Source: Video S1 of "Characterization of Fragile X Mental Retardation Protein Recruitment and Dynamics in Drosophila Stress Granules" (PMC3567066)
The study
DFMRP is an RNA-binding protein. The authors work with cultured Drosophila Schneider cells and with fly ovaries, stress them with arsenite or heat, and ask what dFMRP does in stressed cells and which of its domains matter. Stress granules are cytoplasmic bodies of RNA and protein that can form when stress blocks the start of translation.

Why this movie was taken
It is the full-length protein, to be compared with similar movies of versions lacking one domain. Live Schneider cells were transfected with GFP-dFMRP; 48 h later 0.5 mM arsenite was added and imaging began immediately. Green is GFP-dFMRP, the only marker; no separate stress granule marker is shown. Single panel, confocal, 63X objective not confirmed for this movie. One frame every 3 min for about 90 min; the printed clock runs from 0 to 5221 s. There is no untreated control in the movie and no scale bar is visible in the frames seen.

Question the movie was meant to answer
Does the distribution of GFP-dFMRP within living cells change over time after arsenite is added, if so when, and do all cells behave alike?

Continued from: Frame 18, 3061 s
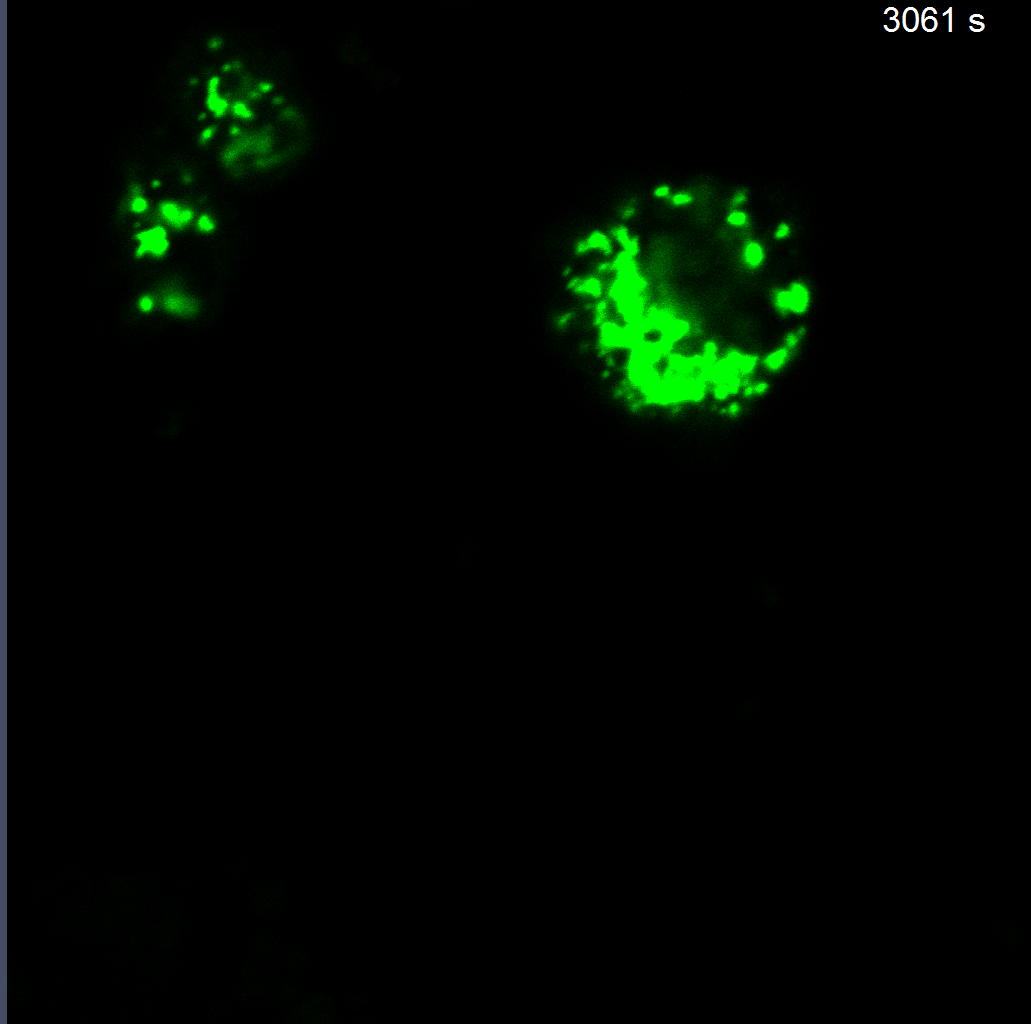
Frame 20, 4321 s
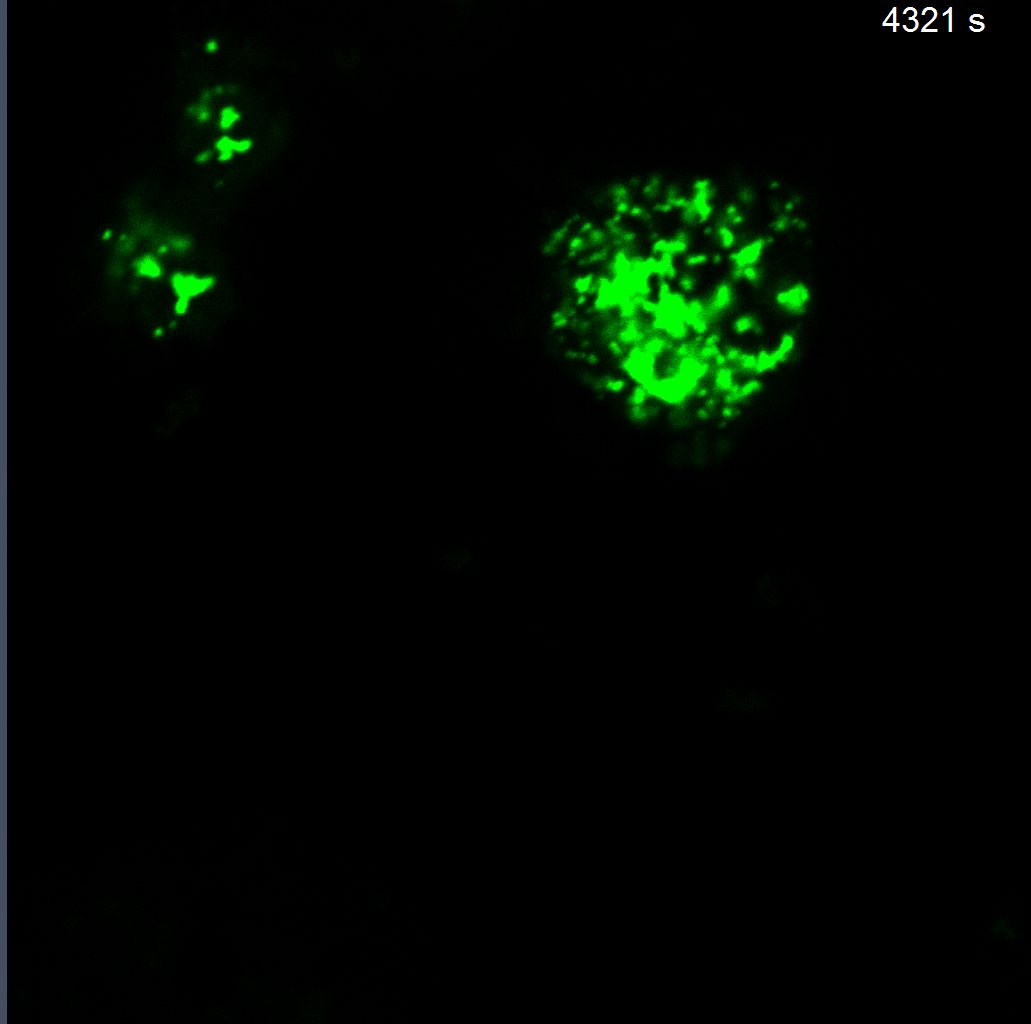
The weakly expressing cells hold most of their bright dFMRP in a few thick bodies. At 3241 s the upper cell keeps the hooked cluster and compact neighbour it showed at 3061 s, over a hazy band, with a scatter of small dots, so its larger bodies already exist and no fresh assembly is seen.

The next image carries the clock of 4321 s although 3421 s is due, so it shows a later state out of order. In it, few of the upper cell's small dots remain, and the lower cell's largest body is branched, as expected if particles stick together but resist rounding into a drop. Capture of small puncta by larger bodies is plausible, but a different optical section through these small cells could also hide them.

The bright cell in that image shows dFMRP particles across the presumed nucleus and throughout its periphery, probably because the section grazes its cytoplasm above or below the nucleus. One large rim body still keeps its place, again consistent with anchoring. Abundant small particles at 72 min mean that the few seen at 5221 s cannot be taken as gradual loss; focus could account for them.

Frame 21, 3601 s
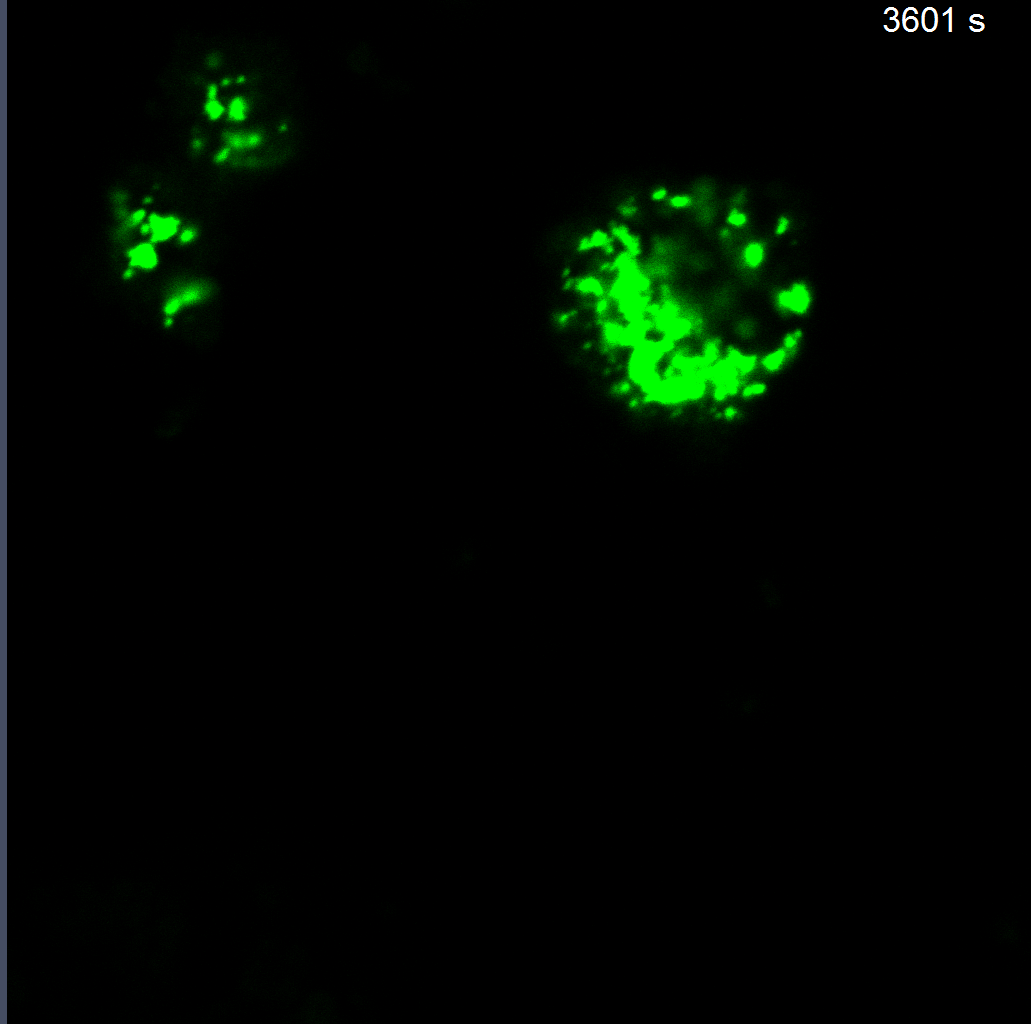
This frame returns to 60 min and shows the weakly expressing cells keeping most of their bright dFMRP in a few thick bodies. The upper cell holds two compact bodies, a blurred band and few small puncta. The pair occupies the places of the hooked cluster and its neighbour at 3061 and 3241 s, so these bodies are being maintained rather than newly built. They stay separate.

In the lower cell, two lumpy bodies touch without rounding into one, again suggesting slow, gel-like cohesion. The body below them, a haze at 3241 s, is now brighter and elongated, as expected if it moves back into focus, although added dFMRP cannot be excluded.

In the bright cell, faint patches over the presumed nucleus and near the rim lie where sharp dFMRP bodies appear in the image stamped 4321 s, so much of that particle gain is probably a focus change. Two rim bodies hold position throughout, supporting anchoring.

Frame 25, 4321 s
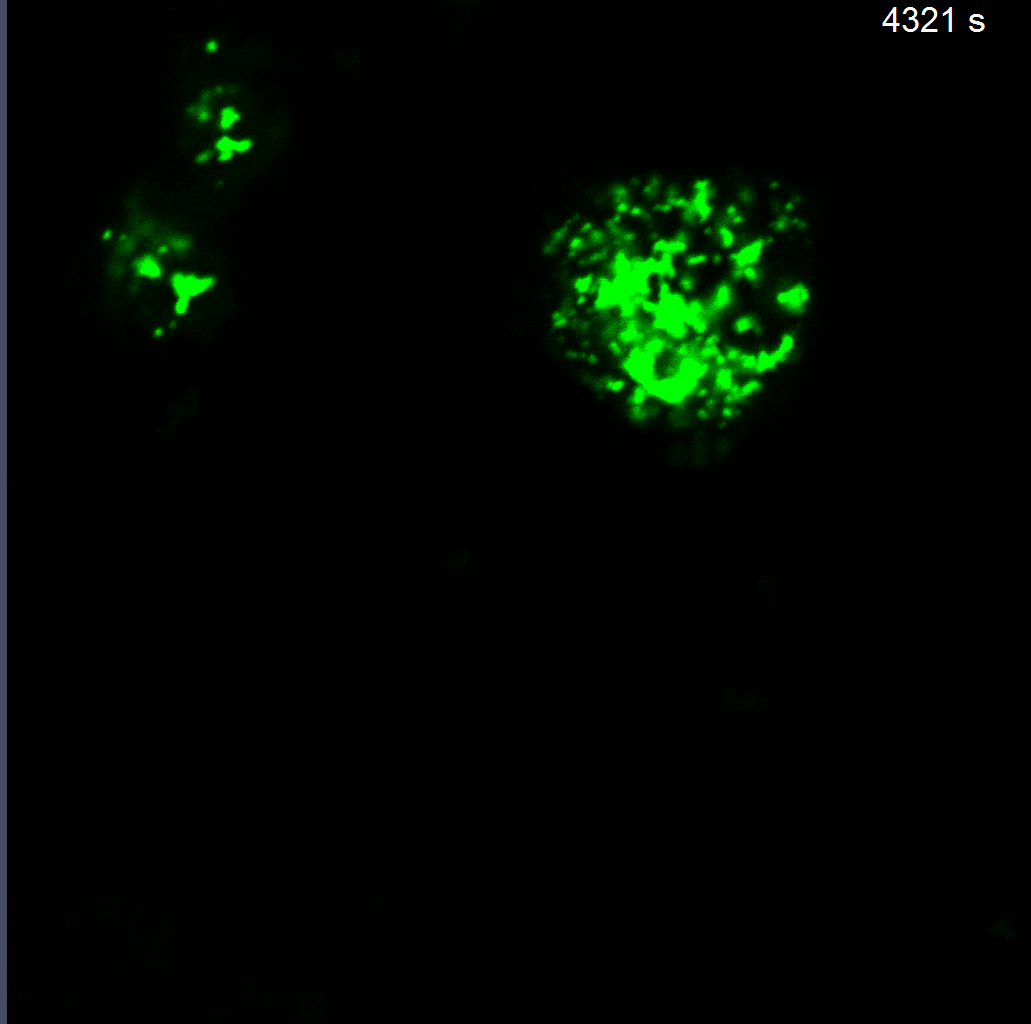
The cells are mostly holding on to dFMRP bodies they have already built, and those bodies keep irregular outlines instead of rounding up. In the upper weak cell, the blurred band resolves by 3781 s into a lobed body that stays lobed through 4321 s. The paired bodies above it do not join: one fades in place while its partner persists. This suggests slow, gel-like cohesion or small units held side by side. It does not mean that the protein is frozen: in unstressed fly cells, most GFP-dFMRP in a granule exchanges with a half-time near 22 s (PMC8903291).

In the lower cell, the blurred body sharpens into a bent rod by 3781 s, then its elbow fills in to give the branched shape by 4141 s. dFMRP could be accreting there, but the two large bodies nearby dim over the same period, so a drifting section is at least as likely.

The bright cell's nuclear-region particles sharpen gradually, also fitting drift. Its dense mass again curves around a round hollow, seen before at 900–1620 s and at 2701 s and probably a vacuole that excludes dFMRP, while the large rim body stays put.

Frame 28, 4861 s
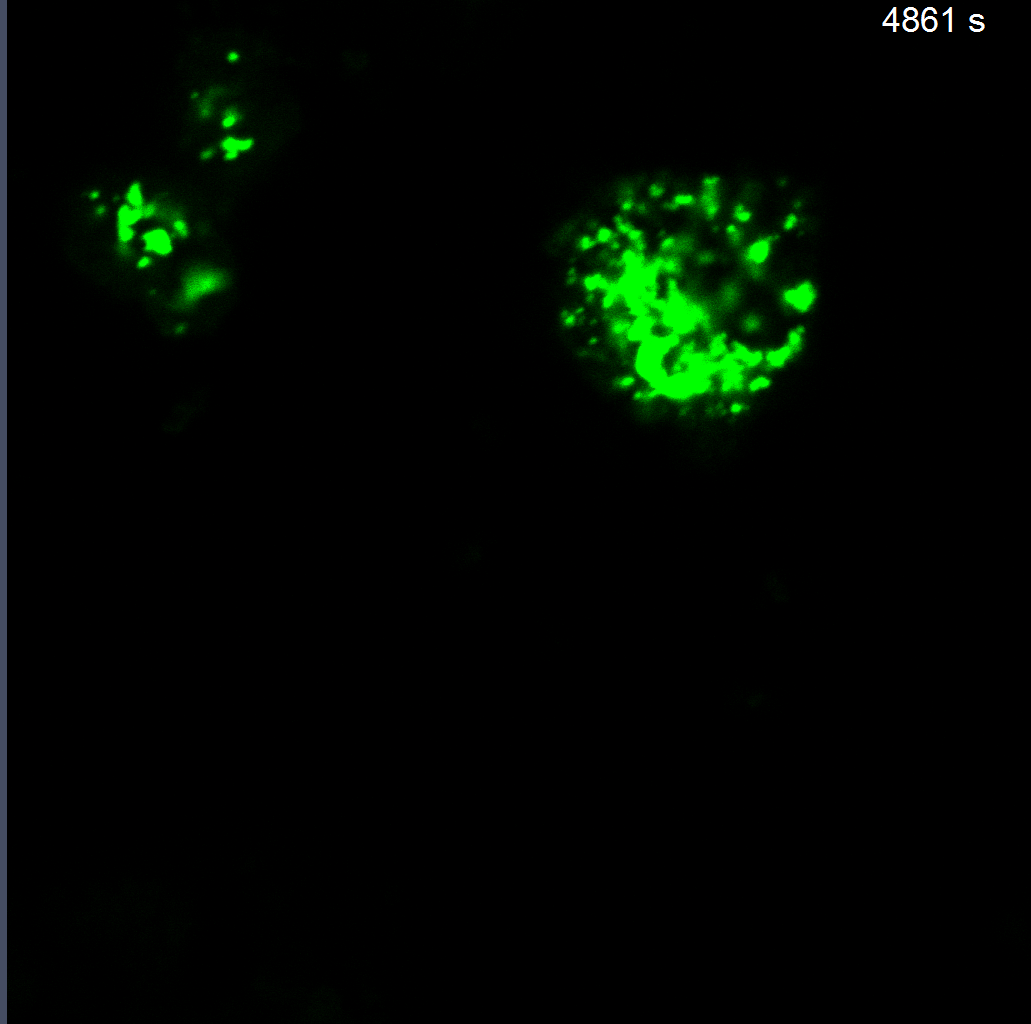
The cells still maintain their dFMRP assemblies at 81 min, with no clear sign of dissolution, as expected if arsenite still restrains translation and keeps mRNAs available to the condensates. In the lower weak cell, hazy signal around the dark space sharpens from 4501 s into a partial ring of bodies by 4861 s. The branched body holds its shape through 4681 s, then blurs in place. dFMRP could be moving from one to the other, but this opposite change fits bodies at different depths passing through the section, so the ring was probably revealed more than newly built.

The upper cell's lobed body still does not round up, again suggesting gel-like cohesion. In the bright cell, particles over the presumed nucleus begin to fade after 4681 s and the periphery thins slightly at the same step, while the large rim body persists, which again fits a change of depth.

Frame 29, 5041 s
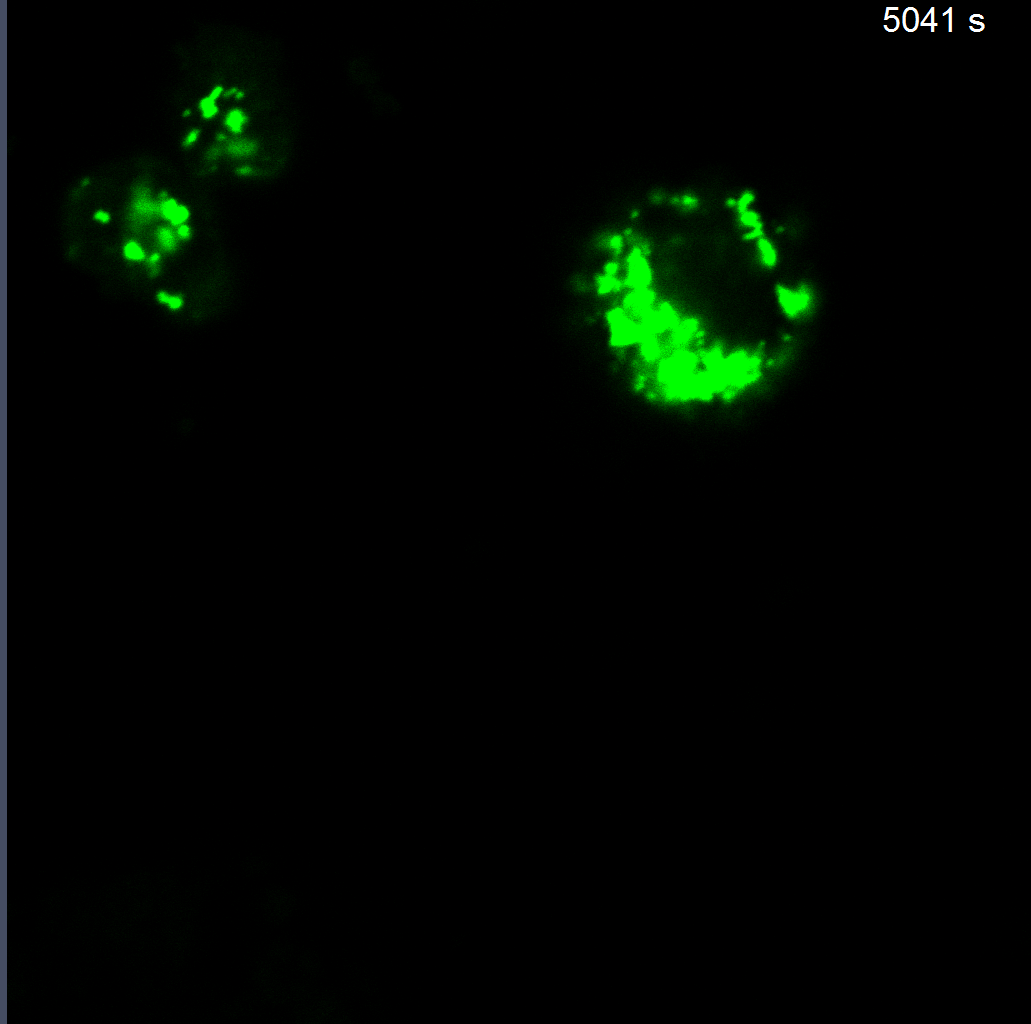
The cells most likely keep their dFMRP assemblies while a different depth of each comes into view, because all three change together within 3 min. In the upper weak cell, the lobed body blurs as compact bodies sharpen above it. In the lower cell, the partial ring gives way to a cluster of rounded lobes, and a small two-lobed body appears near the former blurred one. Such exchanges fit bodies stacked in depth better than simultaneous dissolution and assembly. Faint signal still fills the weak cells' cytoplasm, so some dFMRP may remain uncondensed.

In the bright cell, the section now crosses the presumed nucleus cleanly, with dFMRP massed on one side and a short chain along the opposite edge. Most peripheral specks vanish in this step, the third abrupt clearing of the nucleus after slow filling-in, following those at 1800–1980 s and 2881 s. Repeated refocusing would produce this pattern; the cell would have to rebuild and lose the same particles repeatedly. The large rim body persists. The outline matches that at 2881 s, so there is no sign of further shrinkage since then.

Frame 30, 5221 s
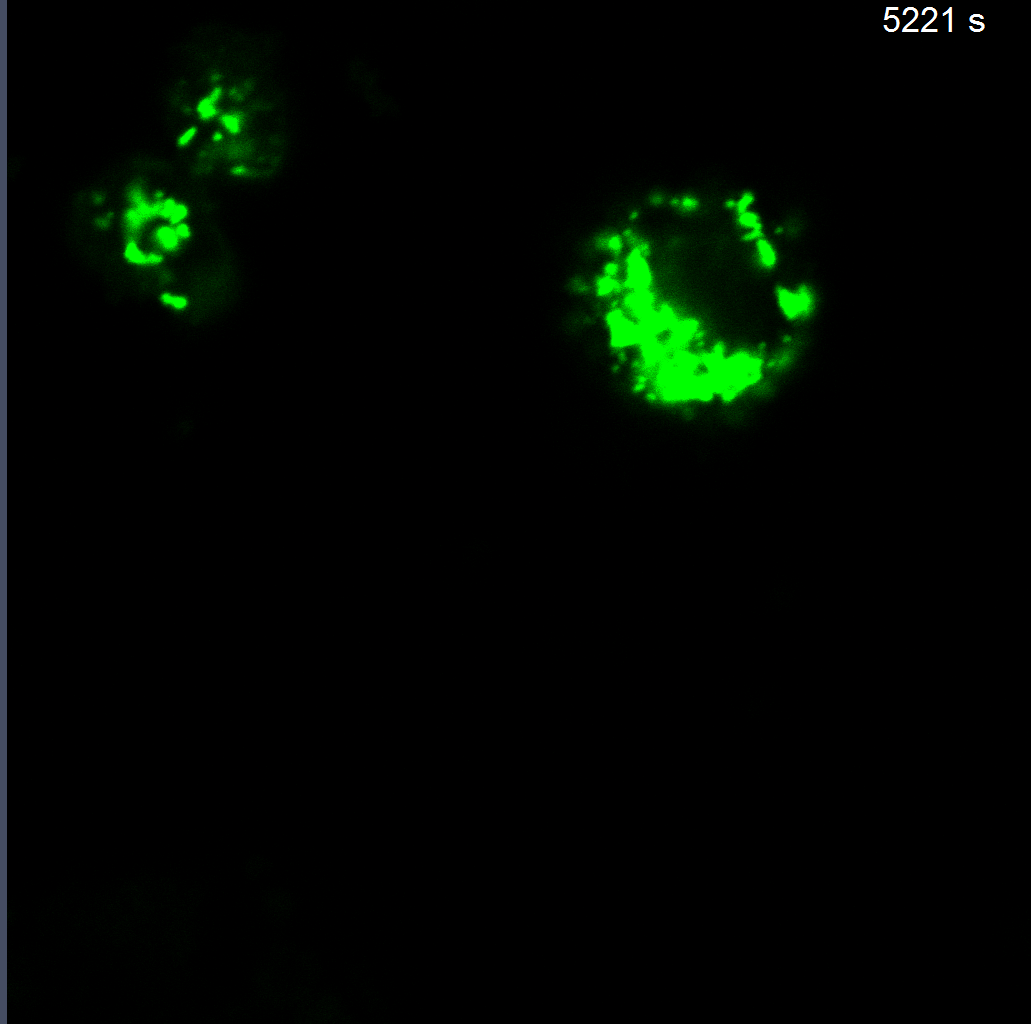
The cells end the movie with dFMRP still condensed and no clear sign of disassembly, as expected if arsenite stress persists. In the lower weak cell, signal that was hazy at 5041 s sharpens into a curved, lumpy band that links the bodies around a small dark space, probably an organelle. A similar partial ring was visible at 4861 s, so it more likely moved back into the section than assembled in 3 min. The nearby two-lobed body stays put without rounding, and the upper cell's paired bodies remain separate, again fitting slow, gel-like cohesion.

The bright cell keeps its mass, rim chain and outline, so the weak cells' changes probably reflect local movement in depth rather than a shift of the whole section. The share of signal in bright bodies is no higher than at 1620 s in either weak cell, so the final ring is not evidence of late growth. The early breakup of the mesh into puncta, and the gathering of dFMRP into bodies over the first half hour, better support a stress response, though one that differs between cells.

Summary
DFMRP binds mRNAs in the cytoplasm. Arsenite probably blocks translation initiation, freeing mRNA-protein complexes that can stick together, although this movie shows only dFMRP.

At 0 s the two weakly expressing cells hold dFMRP as a fine mesh and specks, largely unchanged at 180 s, grainier by 360 s and studded with puncta by 540 s. Bright foci then take up a growing share of the cytoplasmic signal: from 8% to 46% by 900 s and about 70% by 1620 s in the lower cell, and from 2% to 32% and about 58% in the upper. After about 27 min neither share shows a lasting rise. The lower cell has few, large bodies by 1440 s; the upper keeps about twenty puncta to 2340 s, and its thickest bodies are present by 3061 s. Irregular bodies persist to 5221 s, with no clear disassembly.

The bright cell starts with dense masses, but its finely beaded rim becomes separate compact bodies by about 900 s, and several still line the presumed nucleus at 5221 s. Particles over its nucleus build up slowly and clear abruptly three times, which is focus drift with probable refocusing. Two images are out of order: copies of the 5221 and 4321 s images stand where 1260 and 3421 s should be.

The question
The movie answers partly. Yes, GFP-dFMRP redistributes from mesh to foci: change is visible by 360 s, clear by 540 s, and largely complete by about 1440–1620 s in both weak cells. Comparing 0, 540 and 1440 s shows it best. The bright cell's rim supports this, because it is already clumped at 540 s while the section still crosses the presumed nucleus; the end frames cross it too, but the dark area is about half its first size, so depth or nuclear size differs.

The cells do not behave alike. The upper weak cell lags the lower by only a few minutes in how much it condenses, but its bodies stay smaller and more numerous. The bright cell was already clumped and too saturated to judge in its main mass.

In the matching movies under arsenite, ΔPP cells also go from diffuse signal to foci within about 15 min, whereas weak ΔKH cells have foci from the start and gain few, and ΔRGG cells change little except with focus. Repeated imaging alone therefore does not coarsen the signal, but mutants are not an untreated control. In other work, GFP-dFMRP co-localizes with the granule marker Rasputin after 45 min of the same arsenite dose (PMC8903291). Stress-granule identity is thus likely here, but with three cells, drifting focus and no marker it is not proven.

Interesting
1. dFMRP bodies stay lobed or touch without rounding (1980–2340 s, 3601–4321 s). They may be gel-like, or clusters held around an unseen scaffold. Yet granules of this protein in unstressed fly cells exchange 82% of it, with a half-time near 22 s (PMC8903291), so a stable outline could surround mobile protein. Confidence is moderate, because depth changes can mimic separation. Photobleaching recovery under arsenite and fast three-dimensional imaging would test this.

2. A large rim body in the bright cell is compact by 540 s and then shifts by less than a tenth of the cell's width to 5221 s, with no lasting growth in visible area. It may be tethered to cytoskeleton or membrane, or trapped between nucleus and cell edge. I am confident about its position but not about tethering. Particle tracking with microtubule, actin and membrane markers, with and without depolymerizing drugs, would separate these.

3. The touching weak cells divide their dFMRP into different numbers of bodies despite the same bath and similarly weak expression. Their stress signalling, mRNA supply, transport or cell-cycle state may differ, though section depth could exaggerate this. Confidence is low to moderate. Whole-cell imaging of many cells, with measured expression and eIF2α phosphorylation and translation assays afterwards, would test it.

